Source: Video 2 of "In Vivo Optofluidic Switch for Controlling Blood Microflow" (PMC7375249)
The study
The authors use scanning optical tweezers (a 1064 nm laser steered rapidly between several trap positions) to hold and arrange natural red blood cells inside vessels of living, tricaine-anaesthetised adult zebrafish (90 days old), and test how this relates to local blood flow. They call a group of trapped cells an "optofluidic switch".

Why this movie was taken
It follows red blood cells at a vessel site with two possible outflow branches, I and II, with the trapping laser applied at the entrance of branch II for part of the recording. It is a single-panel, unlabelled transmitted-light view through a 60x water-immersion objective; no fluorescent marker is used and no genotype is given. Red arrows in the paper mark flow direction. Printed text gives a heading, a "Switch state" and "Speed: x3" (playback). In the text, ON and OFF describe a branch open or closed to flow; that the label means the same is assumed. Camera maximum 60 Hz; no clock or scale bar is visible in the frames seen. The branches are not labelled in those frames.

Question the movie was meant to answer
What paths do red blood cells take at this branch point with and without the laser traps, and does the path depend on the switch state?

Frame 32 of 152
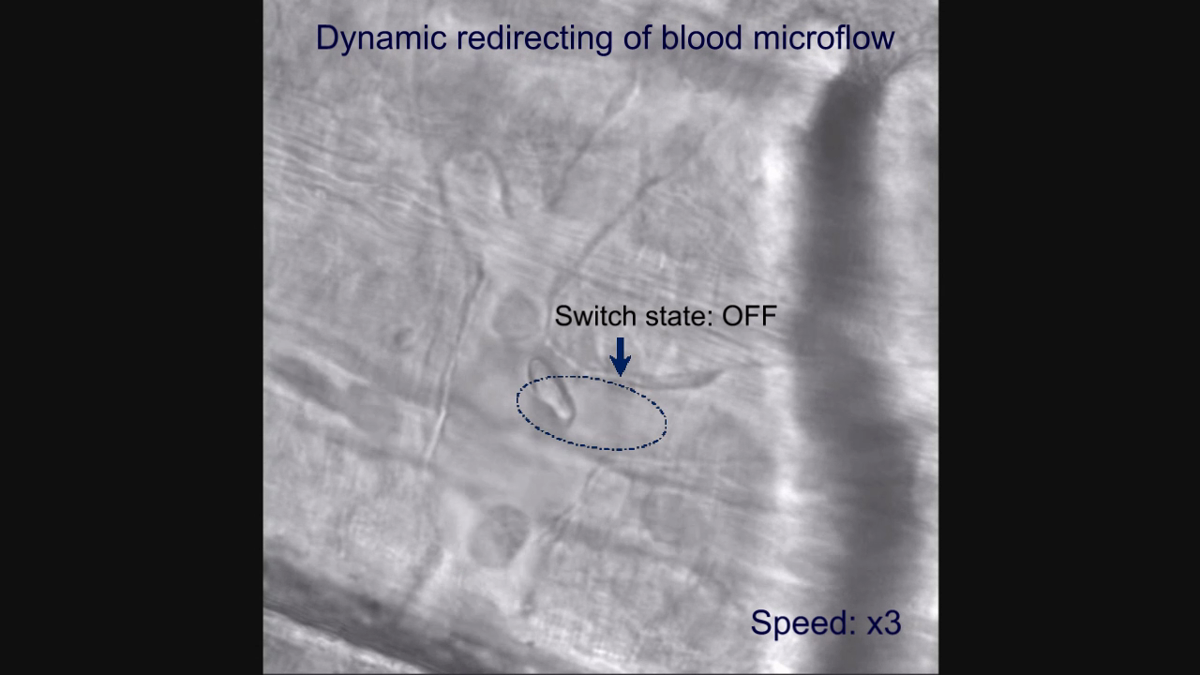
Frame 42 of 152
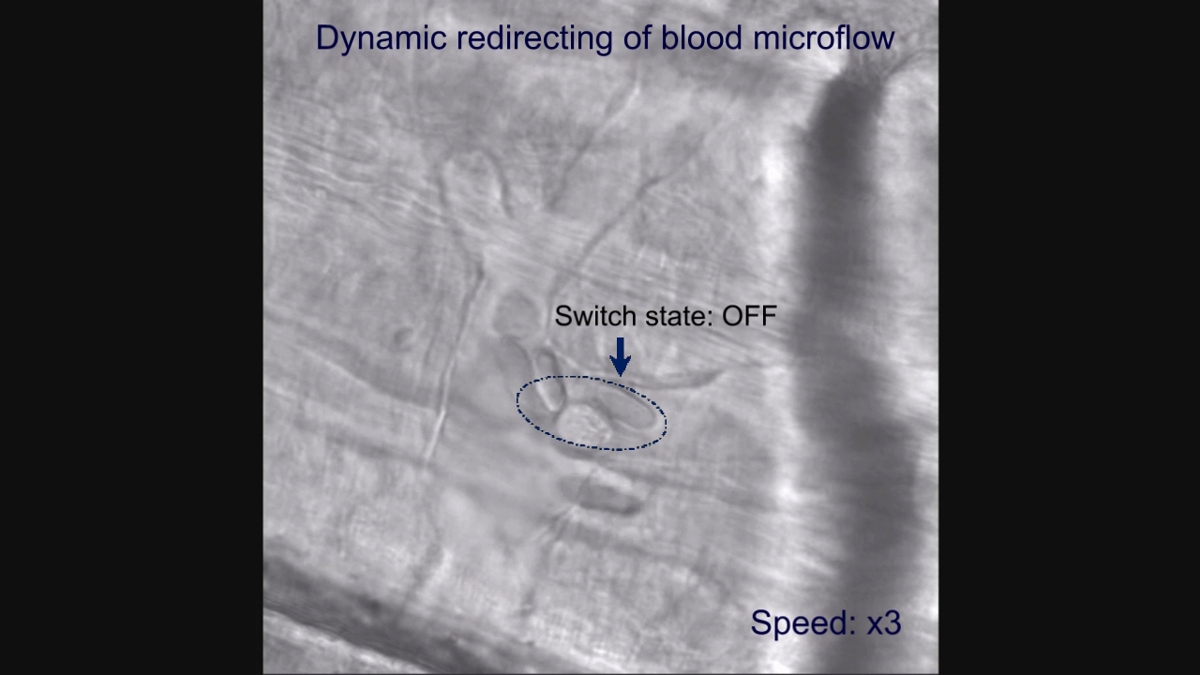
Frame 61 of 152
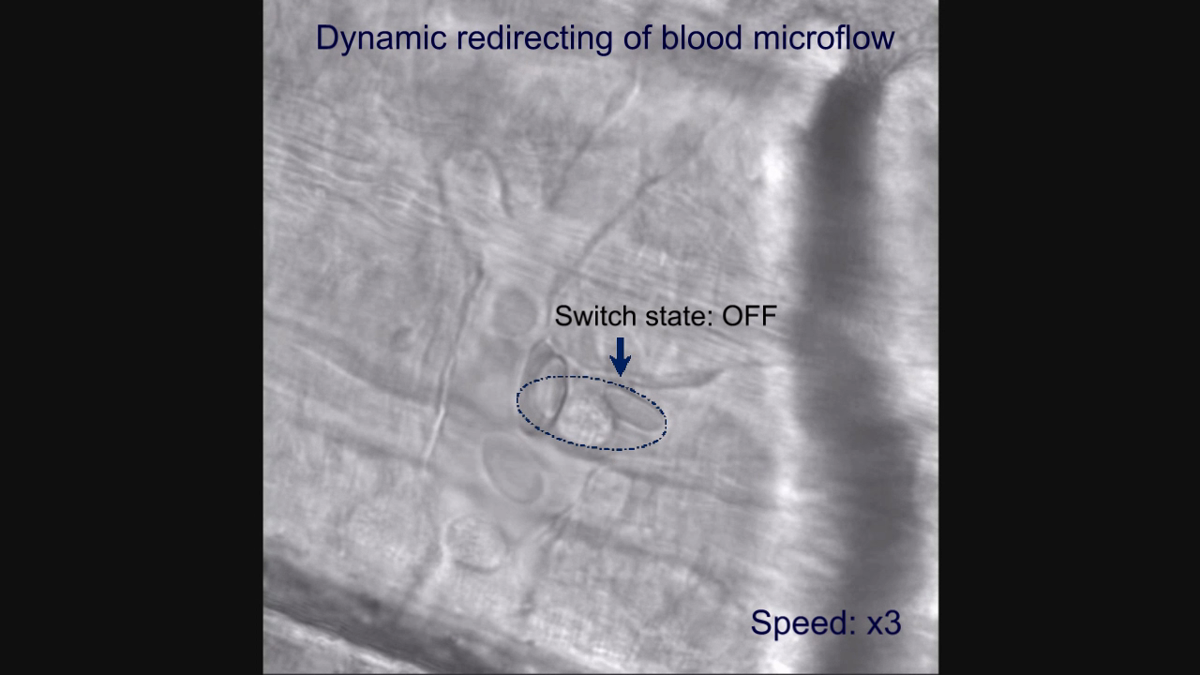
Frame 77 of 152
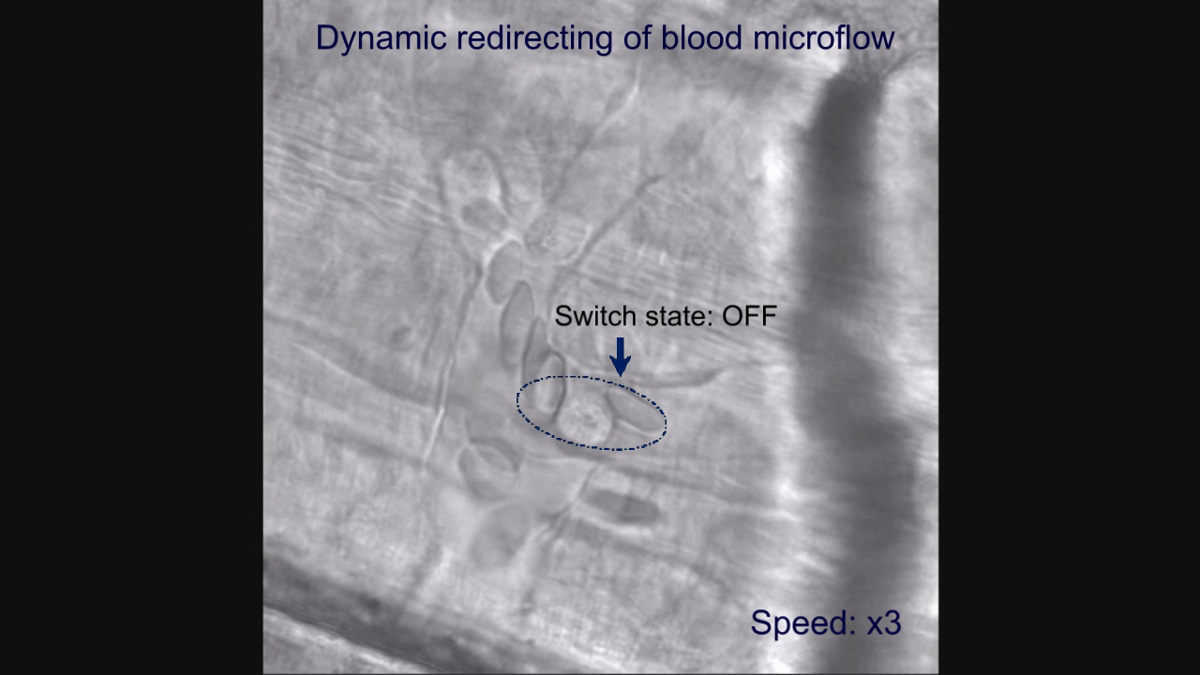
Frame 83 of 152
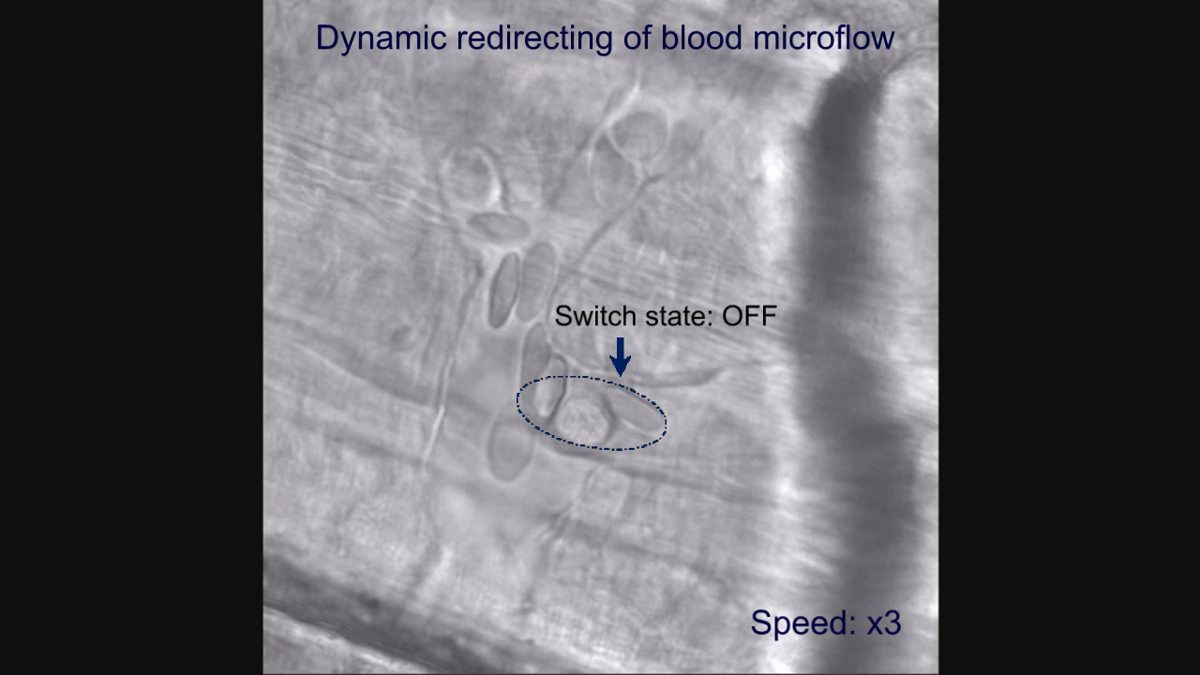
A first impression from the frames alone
Rerouting lags the plug and starts only when a bulky cell reaches the parked one, as if the straight branch has a yield threshold. Seen: cells stop in the side branch by about frames 38-39, but the round cell in the straight branch stays put until about frame 67. In between, the parent vessel is nearly empty and its few cells crawl. A red cell reaches the round cell first without moving it. The round cell gives way only when a granular cell arrives with a train of red cells behind it, and sustained traffic follows. Inference: plugging one outlet may first lower total flow through the fork. The alternative path then opens once pressure, supply or the push of a bulky cell exceeds what holds the parked cell. Opening would then be a threshold event and not a smooth redistribution. A coincidental rise in supply at about frame 65 could also explain it.

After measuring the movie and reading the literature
Delayed rerouting: threshold opening not supported
In the single trap cycle filmed, cells took about six seconds to stream into the other branch of a plugged zebrafish vessel fork, and the one cell resting there began creeping forward slightly before any other cell reached it, which argues against a sudden threshold but does not show what caused the delay.

The decisive tests, repeated trap cycles with and without a parked cell and a view of plasma flow, cannot be run here: there is 1 cycle, 1 fork and 1 parked cell. What follows tests the threshold idea only within that event.

Blood enters from below and, before trapping, leaves by branch II. A round cell rests in the neck of branch I. The first reader proposed that, once branch II is plugged, branch I stays shut until a bulky cell pushes the resting cell past a yield threshold.

The delay is real. Branch II is plugged at about frames 35-36, and sustained passage in branch I starts at about frame 67, roughly 6 s later. Meanwhile few cells arrive and one granular cell creeps at about 2 µm/s.

Three measurements argue against a simple threshold. The resting cell (1 of 1) moved downstream before contact: 0.27 µm by frame 58, with the nearest cells 25-35 µm upstream, as the granular cell sped up. With the switch ON it slid about 2.7 µm towards the fork and back within five frames while the wall stayed still, so it was not firmly lodged then. And 1 red cell behind the plug ran at about 20 µm/s into the branch I mouth by frame 40.

Several things count the other way. The early red cell neither moved the resting cell nor passed: it settled on the plug, perhaps drawn by the traps. The creep is small, its match score falls to about 0.89, and earlier ON-state wandering reached about 0.17-0.19 µm, so only frame 58 onward stands out. The fast exit at frames 66-68 coincides with a red cell and the granular cell arriving, so contact may have finished the job.

The cause of the wait is untested. Of three parent lulls of at least 10 frames, 2 follow no new closure (80-99 and 138-152), which favours intermittent supply. But the first directly follows the plug, and none as long is detected before it, where a printed arrow partly masks the vessel. A crossing vessel's left arm also fell quiet, but its right arm did not and it does not correlate with the parent. A plug-induced drop in flow therefore remains possible.

The paper reports the redirection and a 200 ms closing time; Fig S6 says branch I flow ran from 6 to 21 s. It does not discuss the delay or resting cell. Neither of 2 other movies has this geometry. The nearest other paper opened is a tweezers microrouter, without this delay in the passages seen.

Conclusion: seen, a delayed rerouting with pre-contact creep, once. Likely but unproven, an ordinary redirection through intermittent flow.

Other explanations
Not mutually exclusive.
1. True yield threshold set by the parked cell (about 12%). FOR: fast exit at frames 66-68 on arrival of a red and a granular cell; the red cell at frame 40 did not move it. AGAINST: creep before contact beyond earlier downstream wandering from frame 58; 1 free excursion when ON. A threshold that changed after frame 30, or slow creep under a threshold, is not excluded.
2. Plugging raised fork resistance and lowered parent flow (about 40% as a contributor). FOR: the lull directly follows the plug, none as long is detected before it, and a cell creeps at about 2 µm/s. AGAINST: no slowing of 1 red cell in frames 35-40; 2 similar lulls later.
3. The slow granular cell itself held up traffic, with a train behind (about 25% as a contributor). FOR: a red cell appears beside and ahead of it at frames 58-59; closely stacked red cells follow at 64-67. AGAINST: the empty frames 36-46 precede it.
4. The early red cell was pulled by the traps, not redirected by flow (about 30%). FOR: it ends on the plug. AGAINST: it first goes past the plug into the branch I mouth.
5. Artefact (under 5% for exit and excursion, about 15% for the 0.3 µm creep, through focus or appearance change; match falls to about 0.89). A second template was not run.

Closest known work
Nearest opened: PMC7375249 (source): the same event and redirection. Left over: the delay, the parked cell's creep and removal, and the early red cell, in 1 cycle.
PMC10646234 (opened at keyword passages): in vivo tweezers red-cell microrouter sending targets into chosen branches; no plug-to-reroute delay or parked cell in the passages seen.
PMC6750893 (opened at keyword passages): red cells bias flow at diverging capillary bifurcations; smooth redistribution, no trapping or yield threshold in the passages seen.
PMC7571285, PMC5114676 (abstract openings only): red-cell partitioning in artificial networks when one channel is dilated or inflow changes.
PMC13681361, PMC8962364 (abstract openings only): transient capillary stalling, the general kind to which a temporarily resting cell belongs; no optical switch.
Six searches gave no match for the delayed opening; full texts beyond those listed were not read.

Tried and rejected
Automatic template tracking of moving cells locked onto static vessel texture (zero speeds for visibly moving cells); those speeds were discarded. Background-subtracted centroids were used only where blobs were single; some positions were read by eye. Parked-cell tracking was kept because it is wall-referenced and detects the visible ON-state excursion; it fails after frame 68 and is not used there. First scripts failed or printed nothing and were rerun. The printed red arrow overlaps the parent before frame 32, so lulls before the plug are partly masked. The crossing vessel was rejected as a clean systemic control. Not run: a second-template check of the creep, upstream velocity, plasma flow, replicate cycles.

